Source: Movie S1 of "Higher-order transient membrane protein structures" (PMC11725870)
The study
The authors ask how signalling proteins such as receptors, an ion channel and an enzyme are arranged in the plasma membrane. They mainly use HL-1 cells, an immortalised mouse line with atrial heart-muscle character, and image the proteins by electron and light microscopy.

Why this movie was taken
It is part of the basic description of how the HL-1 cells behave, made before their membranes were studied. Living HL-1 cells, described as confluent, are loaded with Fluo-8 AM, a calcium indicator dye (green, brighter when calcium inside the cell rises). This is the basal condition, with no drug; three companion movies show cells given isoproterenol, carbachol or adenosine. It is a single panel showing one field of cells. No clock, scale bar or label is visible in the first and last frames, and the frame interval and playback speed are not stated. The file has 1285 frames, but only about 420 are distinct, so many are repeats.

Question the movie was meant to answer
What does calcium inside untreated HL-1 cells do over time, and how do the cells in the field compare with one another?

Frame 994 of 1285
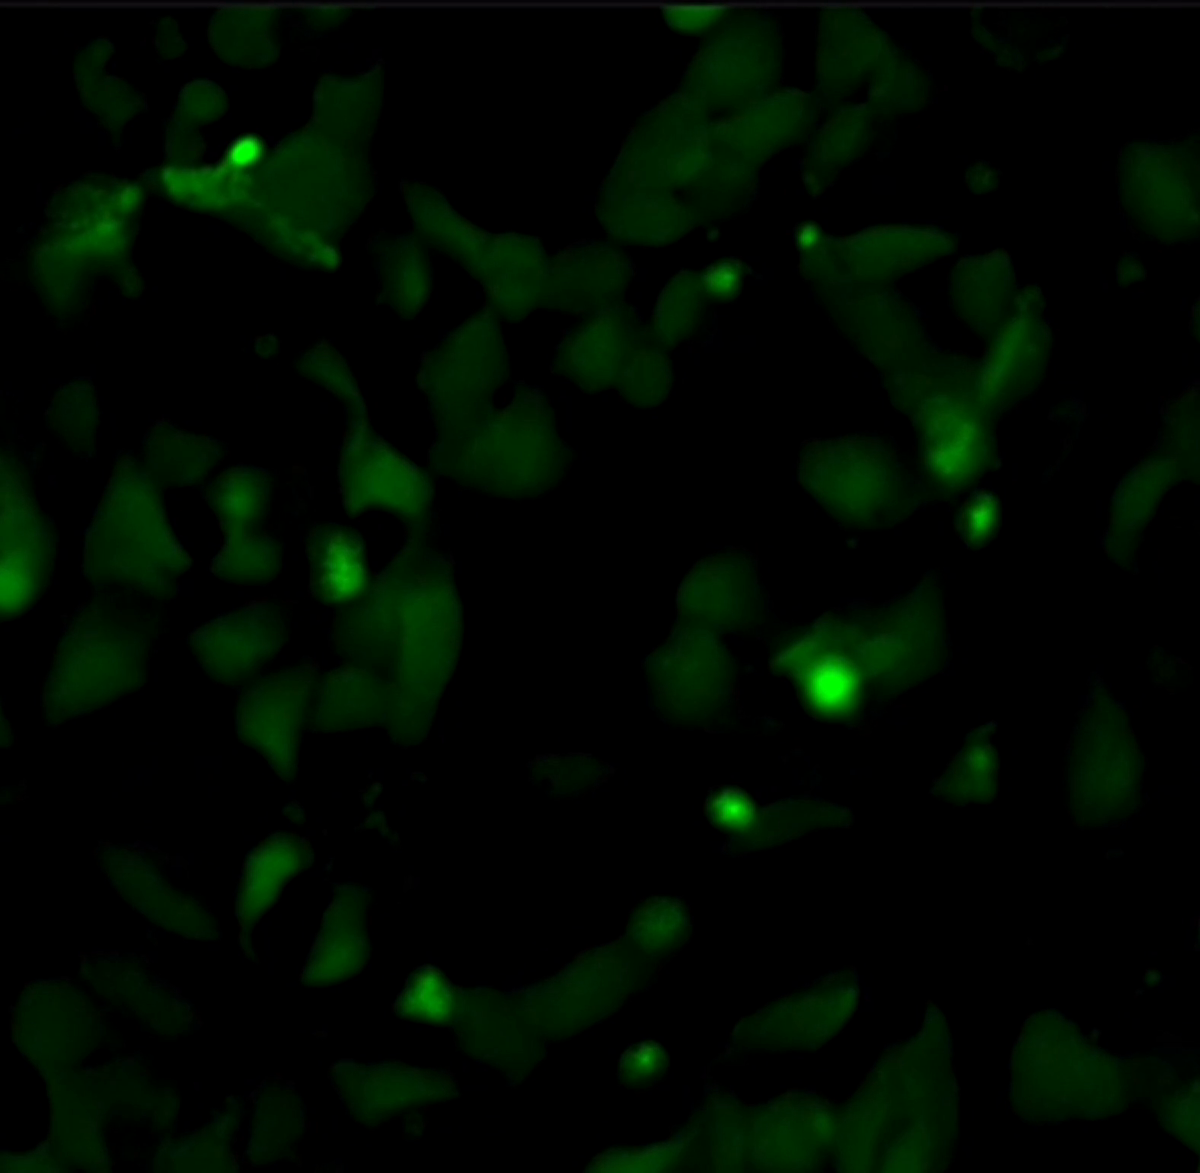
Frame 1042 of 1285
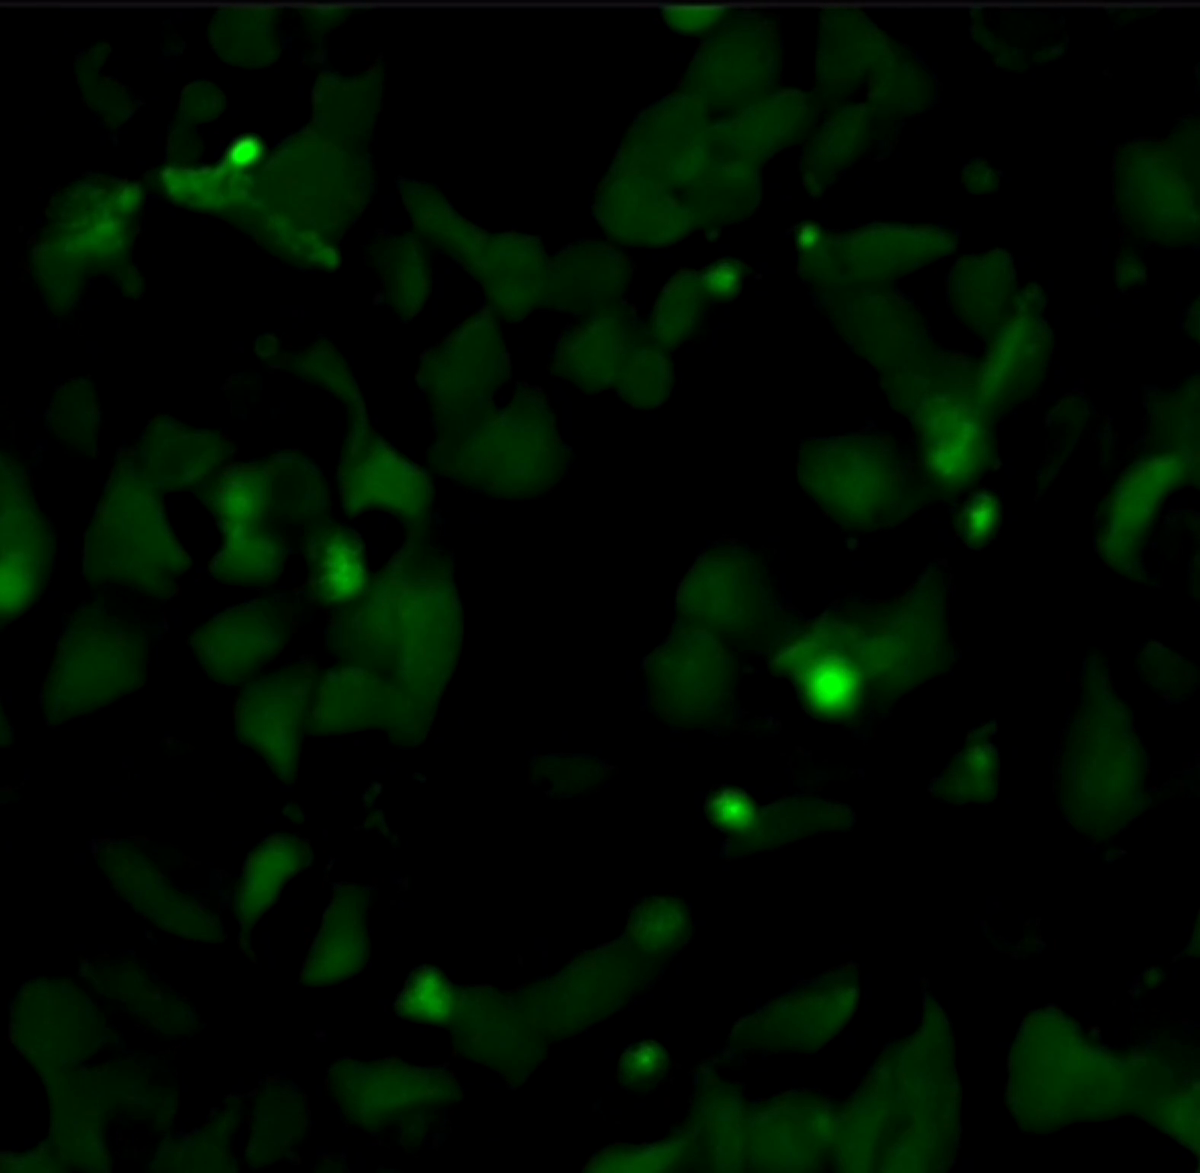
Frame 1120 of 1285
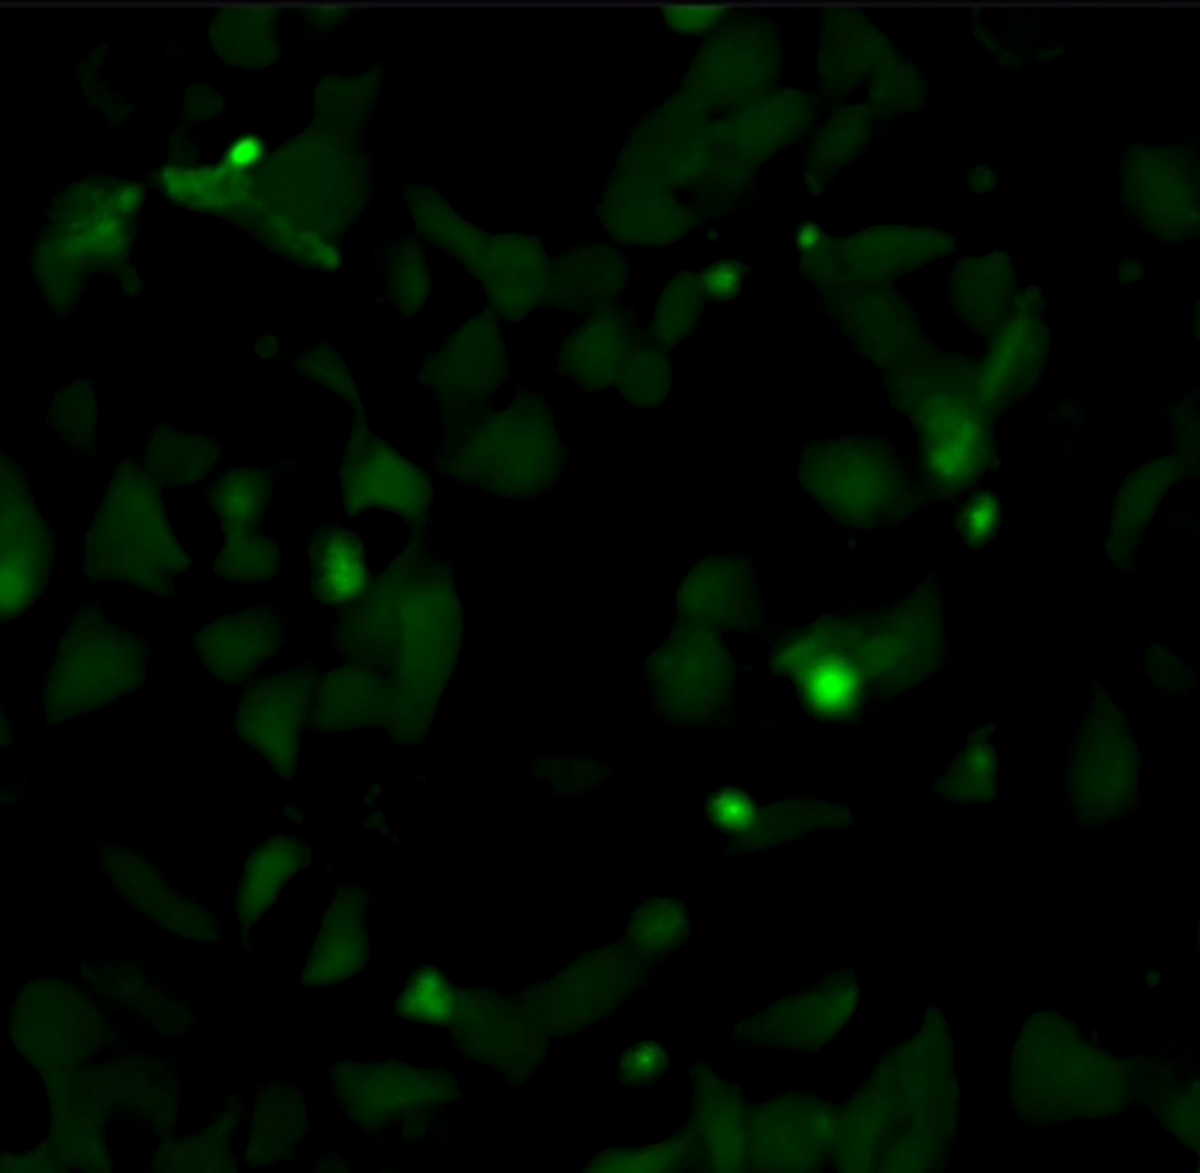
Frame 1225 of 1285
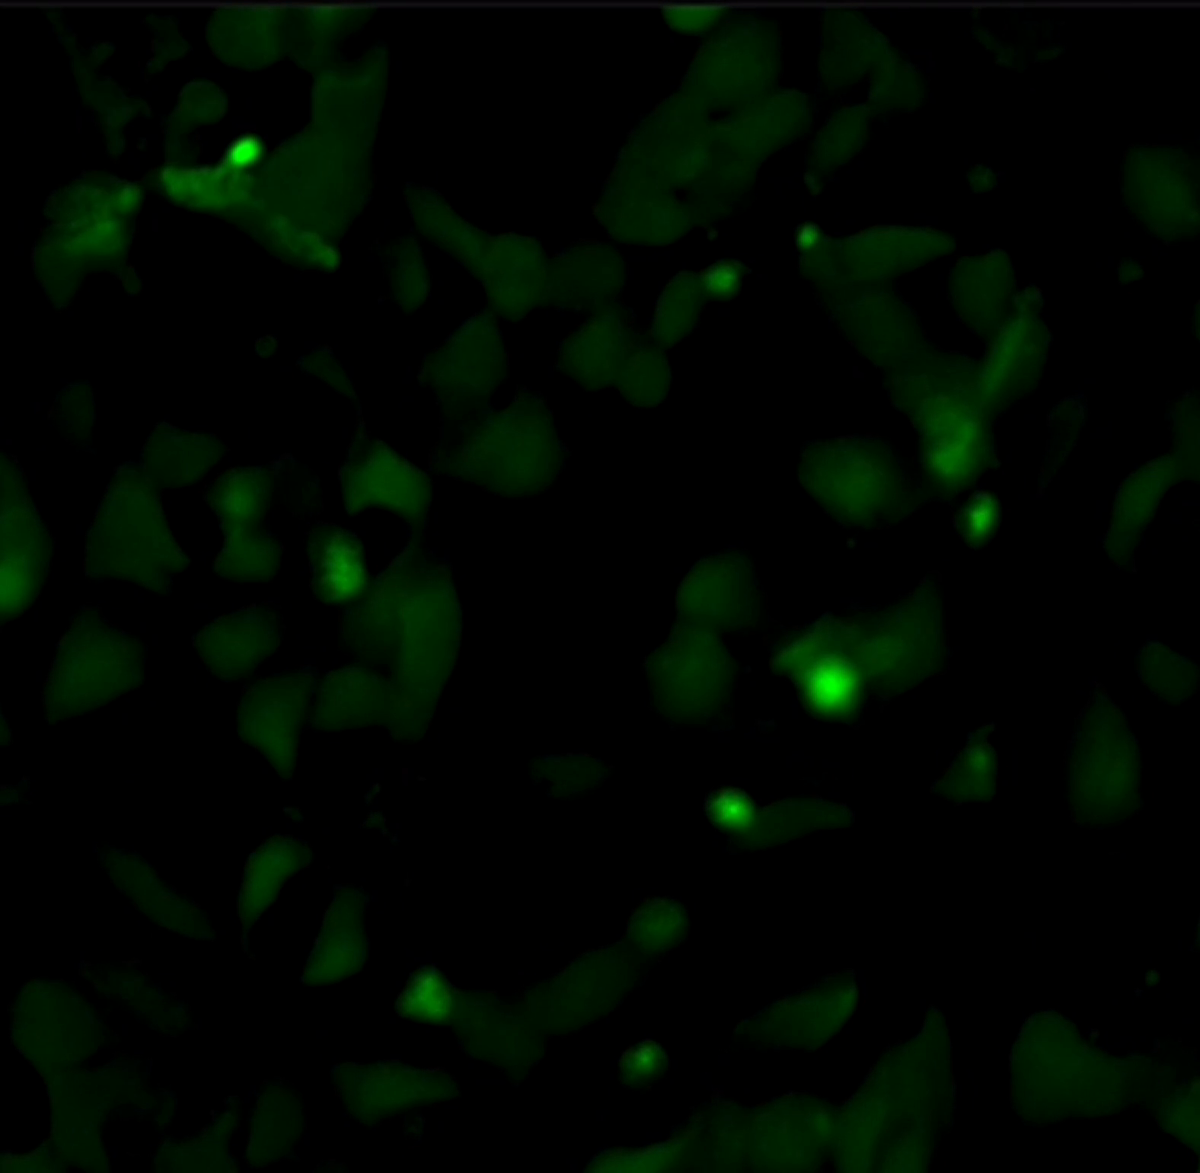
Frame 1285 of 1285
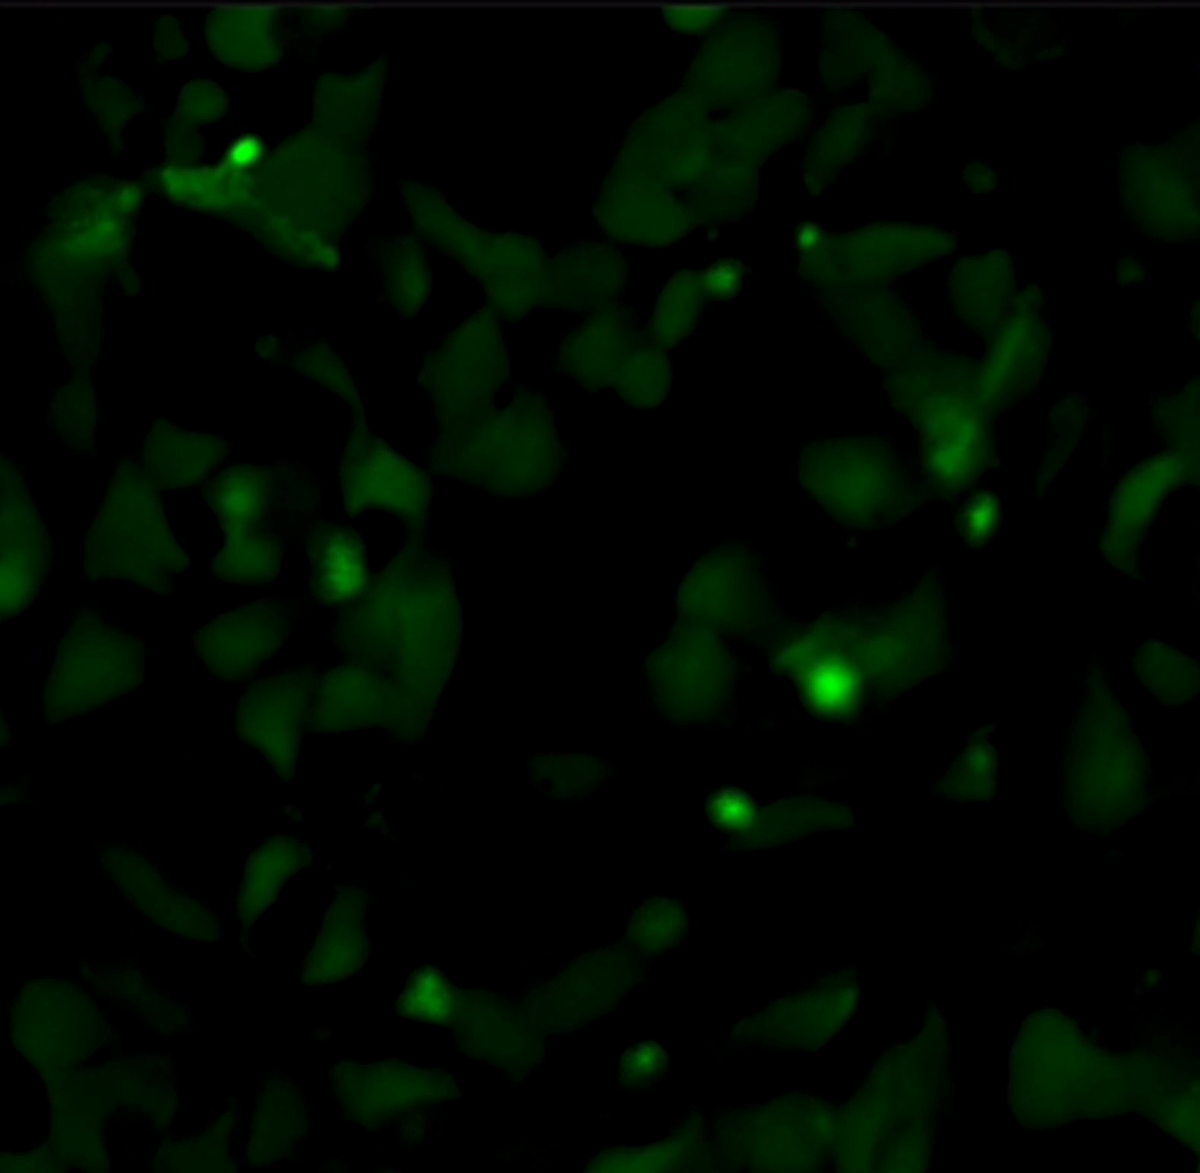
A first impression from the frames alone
The tenth wave stops although the cells beyond had as long to recover as in earlier successful beats. At the tenth rise the paired cells brighten and the faint cell beside them returns, but the slender extension and the upper-left corner keep dimming (frames 1174 and 1211). The upper left had then rested for about 110 frames since its previous rise. Earlier in the movie it followed the right edge at an interval of about 105 frames, and the paired cells themselves fire again after only about 72 frames. Simple refractoriness is therefore a weak explanation. Falling gap-junction coupling, or too small a source driving too large a sink, fits better. Slower recovery developing late in the upper left remains possible. Coupling was not measured.

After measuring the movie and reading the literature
A fading heart-cell wave misses one corner once
In one sheet of heart-derived cells, the calcium wave weakened over about three beats until it failed to raise calcium in most of one corner, yet that whole corner fired on the next beat about 70 frames later and its neighbours followed, so the cells had not permanently lost the ability to fire.

What caused the failure is untested: coupling, voltage and recovery time were not recorded, and pacing cannot be done on a movie. What is seen is one failed beat, in one region of one field.

HL-1 cells pass excitation from cell to cell, and the dye shows where it arrives. Most waves enter at the right edge and sweep left. At the tenth, 16 of 16 right-hand and 6 of 6 left-middle units respond, but only 4 of 11 in the upper left, against 11 of 11 at waves 2, 8 and 9. The threshold is lax, so some of those 4 may be false. Traces from the big upper-left cell, the corner and the left cluster stay near the level of beat-free windows, while the same measure detects the beats before and after. Rest was about 113 frames; 104 had sufficed early. So the first reader's core observation holds. The detail about the slender extension does not: it, and the top of the corner, rise slightly. The wave fades out.

The failure built up. Upper-left rises in waves 6 to 10 were 8.9, 8.5, 6.5, 2.8 and 0.2, while the right fell from 4.8 to 2.9. Crossing was later at waves 7 and 8 (about 6 frames instead of 2.5) but less so at wave 9 (3.5), so the delay did not lengthen steadily.

About 70 frames later 11 of 11 upper-left units fire, 10 of 11 more strongly than at wave 9 but none as strongly as at wave 8. The upper left leads and the paired cells follow by about one image. This makes lasting uncoupling unlikely, though the beat starts at the image edge and a shared off-field source is possible.

Did rest restore the corner? The evidence is mixed. Interval and rise are uncorrelated raw (rho -0.01); after trend removal rho is 0.65, driven by the last three beats; and wave 7, after a long pause, was no larger. The reader was right that an unchanging refractory period fails. Source-sink mismatch, partial loss of coupling and slowing recovery all remain open, and I cannot rank them firmly.

No companion movie shows a full failure. One region in the isoproterenol movie alternates strong and weak, but not in step with interval.

The paper plots mean traces and describes synchronous cells; I found no regional failure in it. Conduction block at cell scale, recovering later, is known in an HL-1 subclone. This is an ordinary example of a known phenomenon.

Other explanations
1. Source too small for the sink on weak coupling, no slower recovery. FOR: the feeding left-middle cells weakened (7.2 to 4.0); neighbours follow the upper left in reverse at 1225, as one-way block predicts. AGAINST: nothing decisive. About 30%.
2. Partial or reversible fall in gap-junction coupling. FOR: later crossing at waves 7-8. AGAINST: wave 9 crossed faster (3.5) than waves 7-8, and the left-middle followed the upper left at 1225. A lasting, complete uncoupling is unlikely; a partial fall is not excluded. About 15%.
3. A refractory period fixed for the whole movie. Contradicted by the 104-frame success. It does explain the stop near 1266, about 40 frames after the left fired.
4. Bleaching, focus or clipping. Explains slow dimming, not the failure and rebound. Under 3%.
5. Light damage or dye buffering as the underlying cause of the decline: compatible with the above, untested.
CAVEAT on the 1225 beat: it starts along the upper-left image edge, so it may have begun off-field; the lead over the paired cells is only about one image, so reverse crossing is inferred from order, and a shared off-field source is not excluded.

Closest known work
Nearest opened: PMC6004038 (passages), HL1-6 subclone of the same line, fluo-4. Same: cell-scale lines and groups of conduction block, irregular triggers, block sites that later conduct normally, refractory mechanism proposed. Differs: block studied as re-entry cores. What is left as new: only a single unprovoked, gradually building failure in parental HL-1 cells.
PMC3938655 (opened in passages): HL-1 cells are heterogeneous; carbenoxolone slows and blocks conduction; pacing above 4 Hz slows it. Differs: drugs and pacing, clones.
Not opened, from titles and openings: PMC6610482 and PMC5874259, conduction disturbance from geometry or source-sink mismatch; PMC4452796, instability of spontaneous neonatal rat monolayers.

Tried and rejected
My earlier reading that the S2 alternation is linked to interval: tested and dropped (rho -0.67 in the wrong direction). Rest-dependence as the main cause: weakened (raw rho -0.01; detrended result driven by three beats). Fixed refractory period: contradicted by the 104-frame success. Lasting complete uncoupling: unlikely given 1225. Bleaching or clipping: does not give the rebound. Longer-window step test: null too wide to resolve small rises; replaced by a check. S2 brightening at 723-727: not counted as a beat, as it coincides with a field-wide shift. Literature searches for phototoxic block and HL-1 alternans gave no closer match by title and opening.

